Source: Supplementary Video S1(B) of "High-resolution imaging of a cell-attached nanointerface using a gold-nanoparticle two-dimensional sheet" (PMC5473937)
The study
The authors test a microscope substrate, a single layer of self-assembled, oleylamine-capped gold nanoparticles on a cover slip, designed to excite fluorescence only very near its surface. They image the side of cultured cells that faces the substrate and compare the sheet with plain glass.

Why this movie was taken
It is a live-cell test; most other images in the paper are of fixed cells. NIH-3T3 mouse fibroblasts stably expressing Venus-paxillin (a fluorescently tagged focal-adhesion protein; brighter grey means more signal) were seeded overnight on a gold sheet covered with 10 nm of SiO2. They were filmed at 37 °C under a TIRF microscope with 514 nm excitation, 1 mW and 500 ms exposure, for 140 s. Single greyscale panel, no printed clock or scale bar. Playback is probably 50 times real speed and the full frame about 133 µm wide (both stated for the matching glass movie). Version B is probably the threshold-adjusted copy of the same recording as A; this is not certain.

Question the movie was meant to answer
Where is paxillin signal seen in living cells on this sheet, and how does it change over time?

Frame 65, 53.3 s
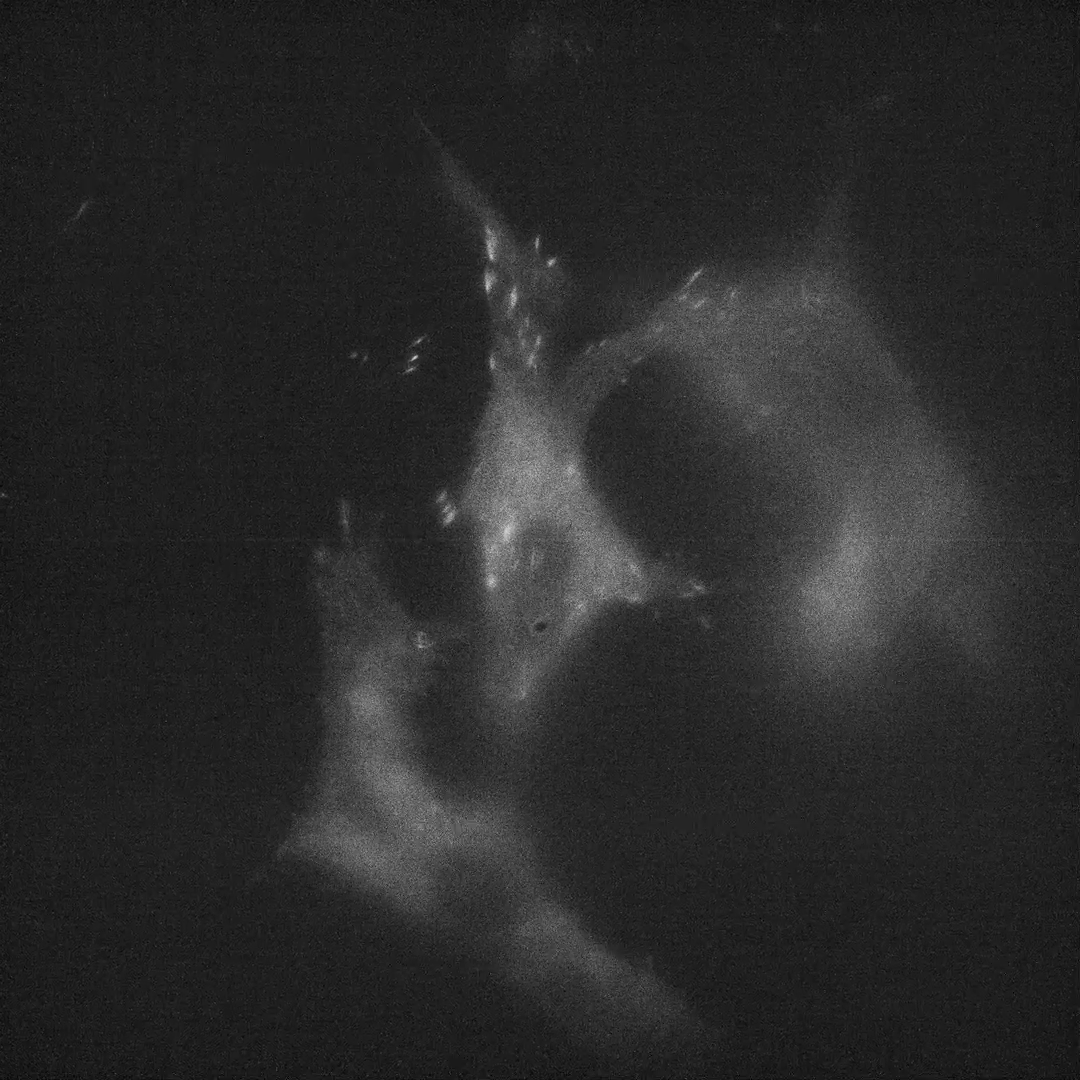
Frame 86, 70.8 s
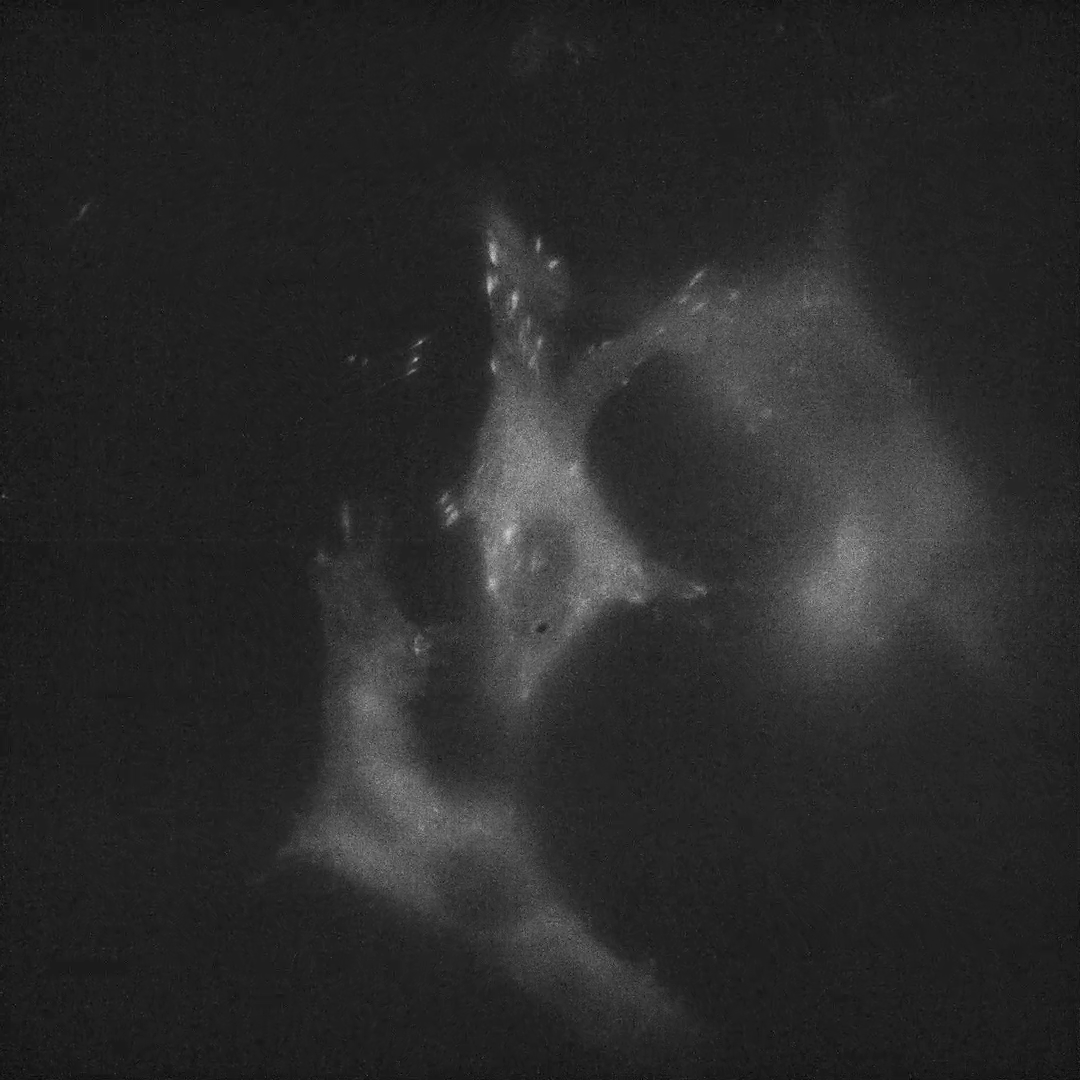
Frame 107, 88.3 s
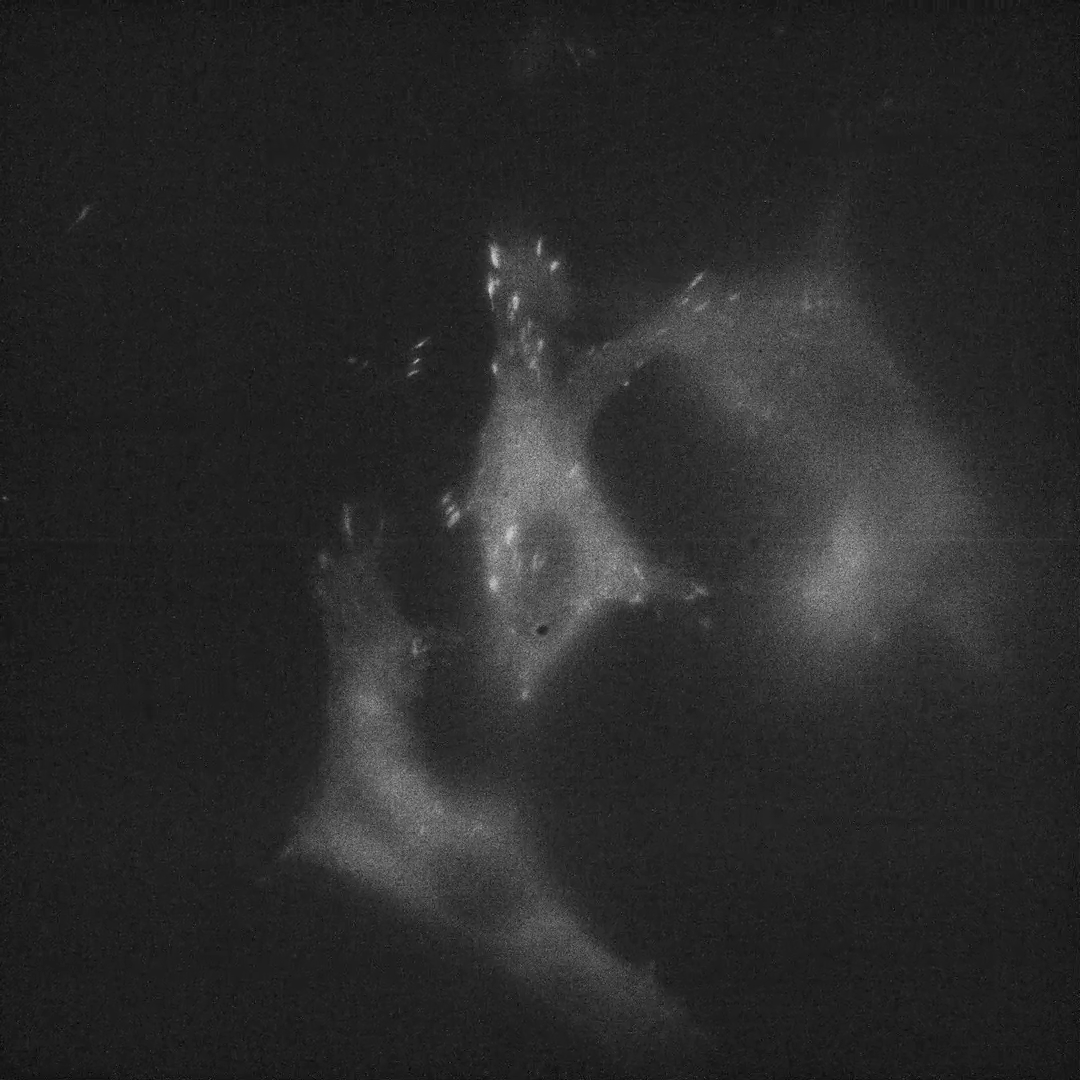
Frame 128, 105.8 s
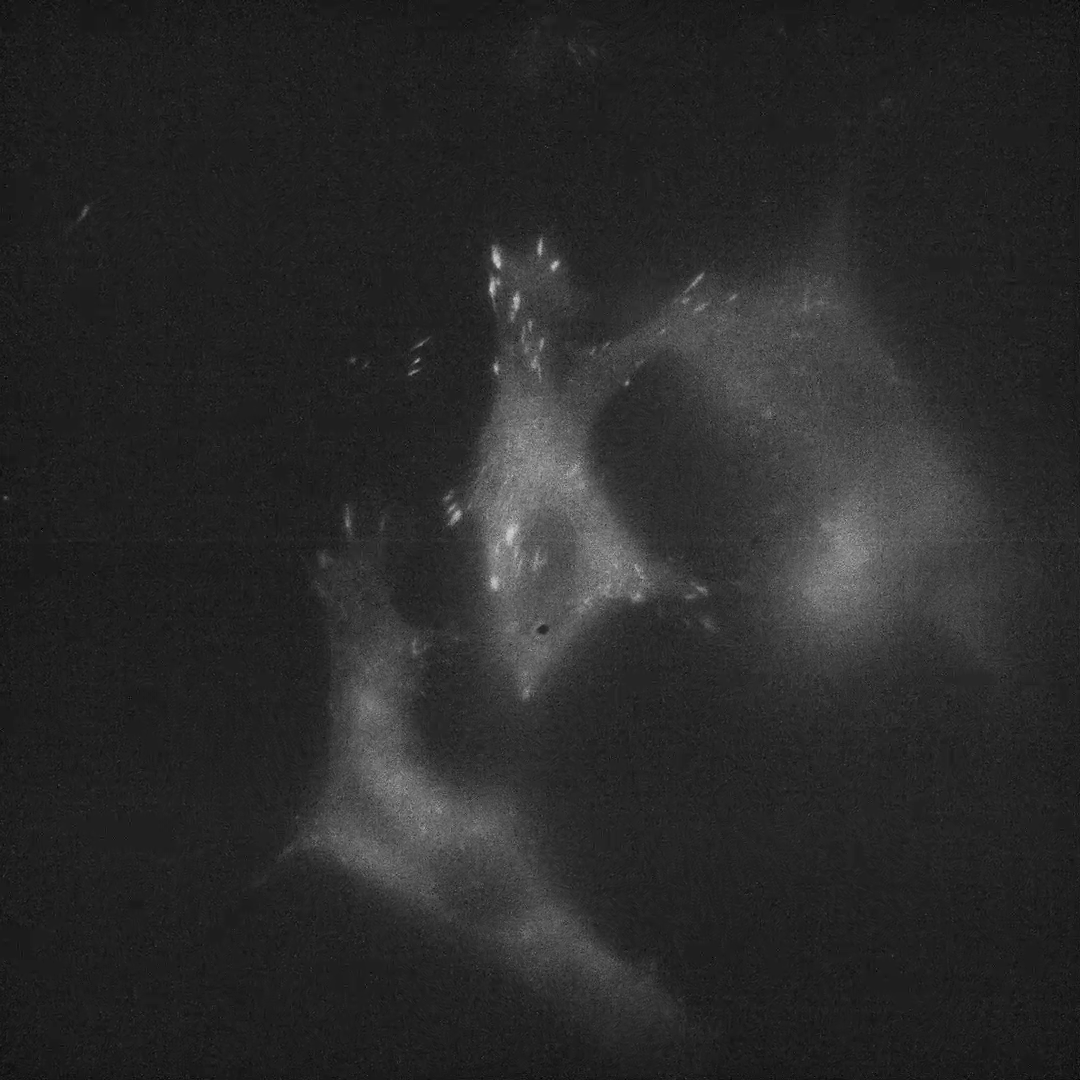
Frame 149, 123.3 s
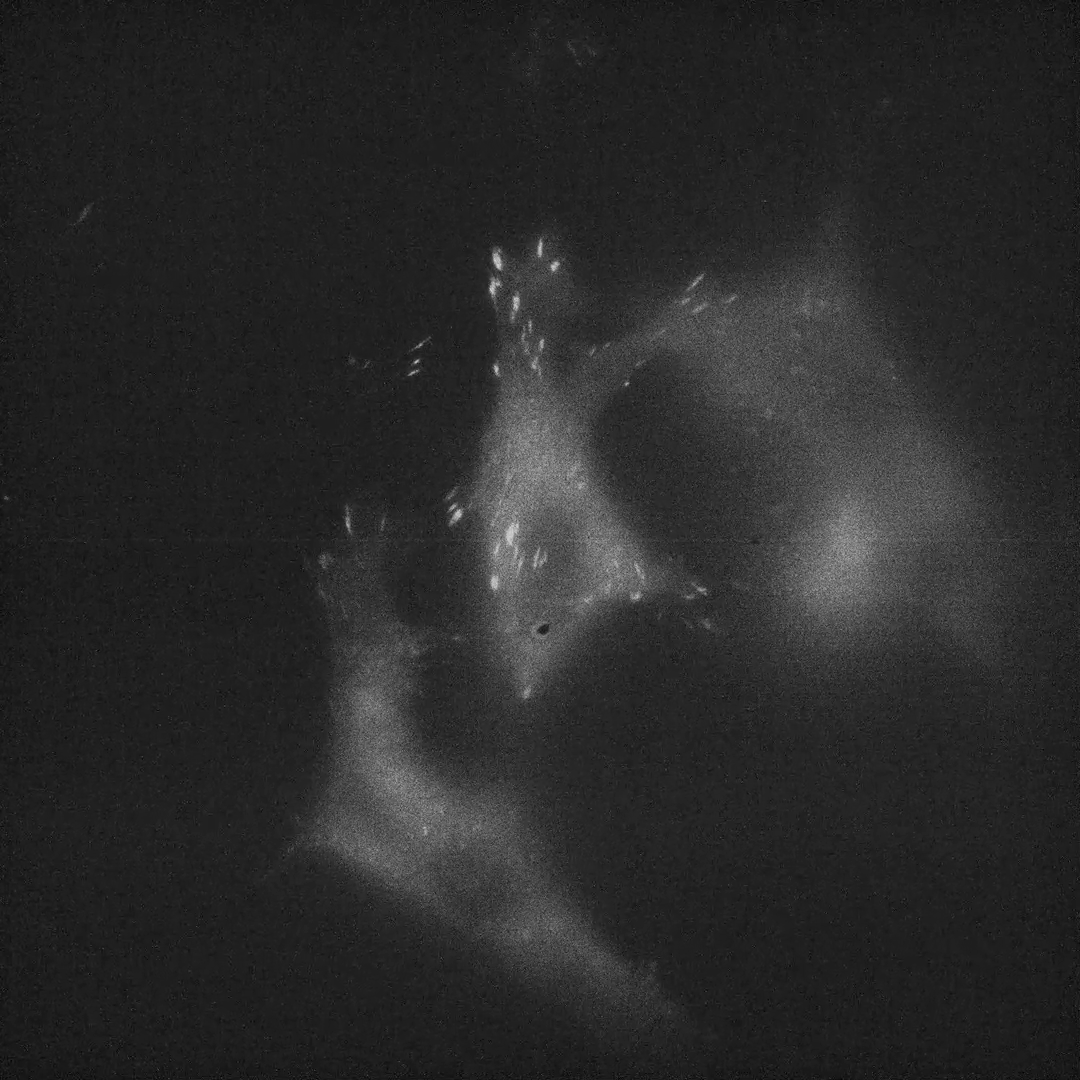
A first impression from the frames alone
The outermost plaque shortens from its far end and slides inward but keeps most of its paxillin as the retracting edge arrives. Seen: as the arm's hazy end draws back, this streak loses about 3 µm from its far end and its centre moves about 1.7 µm toward the cell body beyond drift, while its integrated signal hardly falls. Plaques a few micrometres behind it barely move. Known: trailing adhesions can slide by losing material at the outer end and adding it at the inner end, usually over minutes. Inference: either the existing material is compacted, or paxillin is lost outside and recruited inside in near-exact balance, within roughly a minute. Conserved content during shortening is the unexplained part. It could mean that load on the shrinking plaque increases paxillin binding per unit length.

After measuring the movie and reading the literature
Outer adhesion fades; a separate inner one grows
In one arm of one fibroblast, what looked like a single adhesion shrinking while keeping its protein was two neighbouring adhesions: the outer one faded almost in place while the inner one brightened and shifted about half a micrometre inward.

What cannot be tested comes first: the movie has no height, force or photobleaching data, so why the inner plaque gains paxillin is open.

The first reader saw the outermost paxillin streak of a retracting fibroblast arm shorten by about 3 µm, slide 1.7 µm inward and keep its paxillin. Something does change there, but the object is misidentified. Through frame 58 the streak is two plaques: an outer one at rows 228-232 and an inner one near 250-252, with a dip between them. The reader's window opens at frame 66, when signal has dipped and the gap is partly filled. From about frame 58 to 95 the outer plaque fades. It had crept about 0.5 µm inward, but it then fades nearly in place and leaves a faint line. About half of the 'shortening' is its disappearance. The inner plaque loses about 1.2 µm outside, gains about 0.6 µm inside and shifts about 0.6 µm: slight sliding of a familiar sort.

The conserved content does not stand. The summed signal changes by 0, -17 or -34% depending on background. The inner plaque gained about 30% before the outer one lost much, and kept gaining when it was nearly gone.

What remains is one event in one cell. The 3 plaques left at the arm's end gained 1.69-2.19 fold from frame 20 to 149 by top-hat, while 0 of 13 other measured plaques of this cell rose above 1.12. Several measurements weaken it. From frame 66, two arm plaques and one body plaque further back rise more than the inner plaque. Peak brightness from frame 66 does not single out the end plaques. With an annulus background one of the three gains only 1.21. A plaque of the left cell gained 1.69 with no outer neighbour seen to be lost. In S3A the inner plaque of a fading arm went first and the outer did not grow; in glass 0 of 6 arm plaques clearly grew before focus was lost. So 0 of 3 other recordings repeat it.

Load passing to the remaining anchors is possible, and tension-dependent paxillin recruitment is established. Ordinary maturation or closer contact would also fit, and the authors warn that a very small Z shift affects visibility.

The paper neither describes nor plots the event. The nearest work opened describes adhesions at retracting edges backsliding by treadmilling. The conserved-compaction reading is not supported; the rest is a new case of a known kind, of low interest.

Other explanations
(a) One plaque compacted with conserved paxillin: contradicted by two resolved peaks at f5-f58, by P1 not travelling into P2, and by mismatched timing; the sum is constant with only 1 of 3 backgrounds. About 0.05.
(b) Partial fusion: P1 creeps 0.5 µm toward P2 by f58 and the dip fills from 37 to 54, then P1 dissolves. Haze or focus could also fill the dip. Some local transfer is not excluded. About 0.15.
(c) Focus or height: the sheet excites only very near its surface. Most plaques dip by f66 and many recover, and the left-cell plaque also blurs and then sharpens. For: f66-based rises are not special to the end plaques. Against as sole cause: from f20 no other plaque of this cell rises above 1.12 by top-hat, P1 never recovers, and P5 lengthens 0.95 to 1.30 µm. About 0.35 as a contributor to the gains; it does not explain P1's loss.
(d) Background: withdrawing haze makes 'conservation' undecidable between 0 and -34%.
(e) Ordinary maturation unrelated to retraction: P2 was already growing before P1 was lost, and the left-cell plaque grew too. Not excluded for the gains.
(f) Drift, saturation, compression: drift corrected; A clips 0.005% of pixels; keyframe jumps every 30 frames do not match the slow trends.

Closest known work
Nearest: PMC12642665 (opened in passages, preprint): paxillin TIRF and a model at retracting edges; disassembling adhesions backslide by treadmilling, driven by retrograde flow. Same: outer loss and inward shift at a retracting edge. Different: it concerns disassembly; it was not seen to treat a growing inner neighbour. What is left as new is only this pairing in one arm.
PMC11217342 (opened in passages): local contractility causes centripetal sliding with loss of vinculin over about 10 min. Same: sliding under traction. Different: light-induced, signal falls.
PMC9016114 (opened in passages): review of tension-dependent paxillin recruitment, the mechanism the reader proposed. No retracting-arm data seen.
PMC3136503 (opened in passages): paxillin TIRF tracking in NIH 3T3; warns that adhesions which die can be wrongly assigned as merges, relevant to this misreading.
PMC3312244 (opened in passages): review; nothing specific.
PMC6639384: abstract only.

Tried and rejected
Conservation from one background: three gave 0, -17 and -34%. My earlier statement that plaques 4-6 µm behind the end stay flat was too selective: from f66, two arm plaques further back (m527, m538) rise 1.41-1.45; the full census replaces it. Annulus values for plaques on steep haze are unstable (m527 13.98; b442 negative), so they are not used alone. The off-arm trace in a check was a placeholder of zeros. P1's peak row at f70 and from f86 sits on P2's flank and is unreliable. P2's moment centroid in a check includes P1's tail. The S2A control fails after about f60 from defocus.

